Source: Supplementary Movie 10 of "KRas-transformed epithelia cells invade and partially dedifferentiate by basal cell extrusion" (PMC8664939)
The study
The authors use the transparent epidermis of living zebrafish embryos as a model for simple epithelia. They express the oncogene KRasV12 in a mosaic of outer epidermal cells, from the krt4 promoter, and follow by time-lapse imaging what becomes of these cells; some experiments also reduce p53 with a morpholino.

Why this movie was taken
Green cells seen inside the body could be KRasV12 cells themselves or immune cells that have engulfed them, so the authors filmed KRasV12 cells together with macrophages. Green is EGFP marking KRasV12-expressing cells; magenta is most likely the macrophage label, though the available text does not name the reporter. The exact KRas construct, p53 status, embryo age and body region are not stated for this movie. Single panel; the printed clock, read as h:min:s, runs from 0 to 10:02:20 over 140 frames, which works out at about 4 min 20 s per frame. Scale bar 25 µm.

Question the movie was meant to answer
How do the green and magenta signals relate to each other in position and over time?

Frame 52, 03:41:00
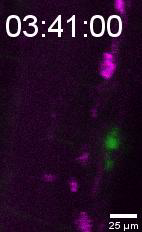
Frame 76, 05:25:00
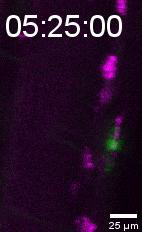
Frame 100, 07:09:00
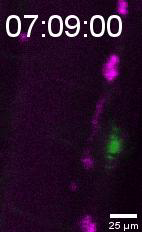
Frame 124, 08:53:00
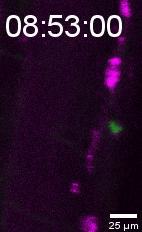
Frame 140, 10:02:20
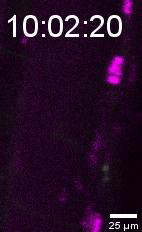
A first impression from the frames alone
EGFP-positive body switches from slow creeping to a fast sweep in the opposite direction. Seen: after about 7 h at one site and roughly an hour of slow upward movement, the body moves about 36 µm downward between about 8:57 and 9:06 (notes: up to about 5 µm/min, summed EGFP nearly conserved) while the macrophage bodies stay put. It arrives longer and much narrower. Established: anchored keratinocytes do not normally move this fast, whereas leukocytes and confined amoeboid cells can. Inference: either a KRasV12 cell freed from the epithelium changed to a squeezed amoeboid-like mode, or a weakly labelled or unlabelled phagocyte carried EGFP material, or the body was displaced passively in a tissue space. The background's question depends on which is true, because this bears on whether an EGFP-positive body inside the embryo is the mutant cell itself.

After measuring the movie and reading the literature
Green remnant darts away, then rapidly fades
In one movie, one green body derived from a cancer-gene-expressing cell loses more than half of its glow, shifts about 40 µm within 17 minutes, splits in two and fades; this fits a dead remnant carried off and digested by a scavenger cell better than a living cell starting to migrate, but no carrier cell was seen.

Cause is untested here: the movie has no nuclear, death, pH or pan-leukocyte marker, and there is one body and one sweep.

The reported event is real. Over frames 124-128 the EGFP body moves about 40 µm down the field in 17 min, at up to 5.1 µm/min averaged over a frame, while summed EGFP and area stay nearly constant and shape changes from about 14 x 11 to 22 x 8 µm. It is caught at intermediate positions, and labelled neighbours move a pixel or less per step. The only other peak step above 1 µm/min in ten hours is 1.3.

What changes the meaning is what lies on either side. For hours there is a bright body with a dim lower tail, and total EGFP is flat. A macrophage-labelled process runs along and over it between frames 64 and 96. Then, over about an hour, the tail and an upper piece disappear and more than half of the EGFP is lost. The thing that creeps upward and sweeps is therefore a remnant with about a third of the signal. After it stops it divides into two dots and fades with a half-life of 25 min, without widening.

I infer, at about 55%, that a fragment or corpse was carried by a phagocyte with little or no mpeg label, then acidified. The magenta evidence is weak and partly contrary: the magenta patch at the departure site stays behind, and magenta in the moving body is lower than before the sweep and no higher than in the first ten frames. Only in the last frames does it rise, and recompression can explain part of that. The case rests on shedding, splitting and fading. The authors' engulfment example shows fragmentation and EGFP loss (Movie 7), and they use such loss as the mark of engulfed dead cells. In flies, macrophages move with corpses aboard and acidify them in about 25 min; in zebrafish, leukocytes take pieces or whole Ras-transformed skin cells. A live amoeboid switch fits the speed and the mobile, long-lived body in Movie 9, but does not predict the break-up and fade. Passive movement along the old tail track remains possible, and defocus could contribute to the fading.

The paper presents this movie as showing no interaction; a referee pointed to faint overlap once the GFP began to move (movie numbering inferred). The sweep and the EGFP losses were not found described. This bears on one movie only, not on the nuclear-marker and fixed-tissue evidence.

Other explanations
1. Living KRasV12 cell switching to confined amoeboid migration, about 15%. FOR: EGFP conserved during the run and nearly stable for an hour before; elongation; no detectable macrophage label travelling with it; speed below the 8.5 µm/min of stable-bleb cells in zebrafish embryos (PMC4328143); Movie 9 has a bright EGFP body that hops and lasts for many hours. AGAINST: fragmentation before, splitting and fading after; one run, then no further movement for about 50 min.
2. Passive displacement in a tissue space or vessel, about 15%. FOR: travel follows the body's long axis and it stops where its own lower tail lay until about frame 100 (kymograph). AGAINST: spread over three intervals and decelerating; labelled neighbours still. Unlabelled tissue cannot be checked.
3. Recoil along a residual tether, about 5%. FOR: decelerates toward the former tail site. AGAINST: no green tether at high gain in frames 121-125.
4. Artefact (drift, splice, two bodies in different planes), about 5%. AGAINST: intermediates, conserved sum and area. Raw stack not available.
About 5% is left for none of these.

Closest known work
Nearest: PMC3001901 (opened): live zebrafish larvae, HRasV12 cells in skin; neutrophils break off small fragments, macrophages engulf whole cells, tethers form, contacts often exceed 2 h. Same biology; other oncogene and cell types. Left as new: only this one example of shedding, a fast sweep and fading in a KRasV12 epidermal-promoter cell, with the carrier unseen.
PMC8664939 (source; opened): same movie; reports EGFP loss after engulfment in Movie 7 and calls Movie 10 non-interaction.
PMC7612538 (opened): Drosophila macrophages keep moving with corpses inside; uptake 5-7 min, acidification about 25 min, GFP gradually quenched. Different animal, no oncogene.
PMC4328143 (opened): switch to fast amoeboid motility in zebrafish embryos; matches the rival, in gastrula progenitors.
PMC4221567 (abstract only): HRasV12 epidermis with neutrophil and macrophage infiltration.
PMC6746390 (abstract only): conidia passed from neutrophils to macrophages.
PMC13522565 (abstract only): epithelial clearance of apoptotic cells in zebrafish embryos.

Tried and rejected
Tissue drift: registration and three tracked magenta bodies. Repeated frames: none. Bleaching: total EGFP flat for frames 31-95, top macrophage not dimming. Defocus: width does not grow, but z-exit is not excluded. Bleed-through: arrival-site magenta does not fall with green; this does not show a carrier, because magenta in the moving body is no higher than in early control frames. Codec desaturation: late green objects pasted on an empty frame and recompressed at 5 qualities x 2 subsamplings; usually too small, one setting reached 9.7, and the true codec history is unknown. Movie 7 fragments were segmented, not identity-tracked, and its live-cell control fluctuates. Movie 9 hops (up to 22 px per frame) come from the authors' arrow, which jitters; the scale bar (88 px) has no printed length, so no µm/min is claimed. Movie 11 bodies change shape strongly; no macrophage label; not measured. Not possible: raw z-stack, nuclear, death, pH or neutrophil label.

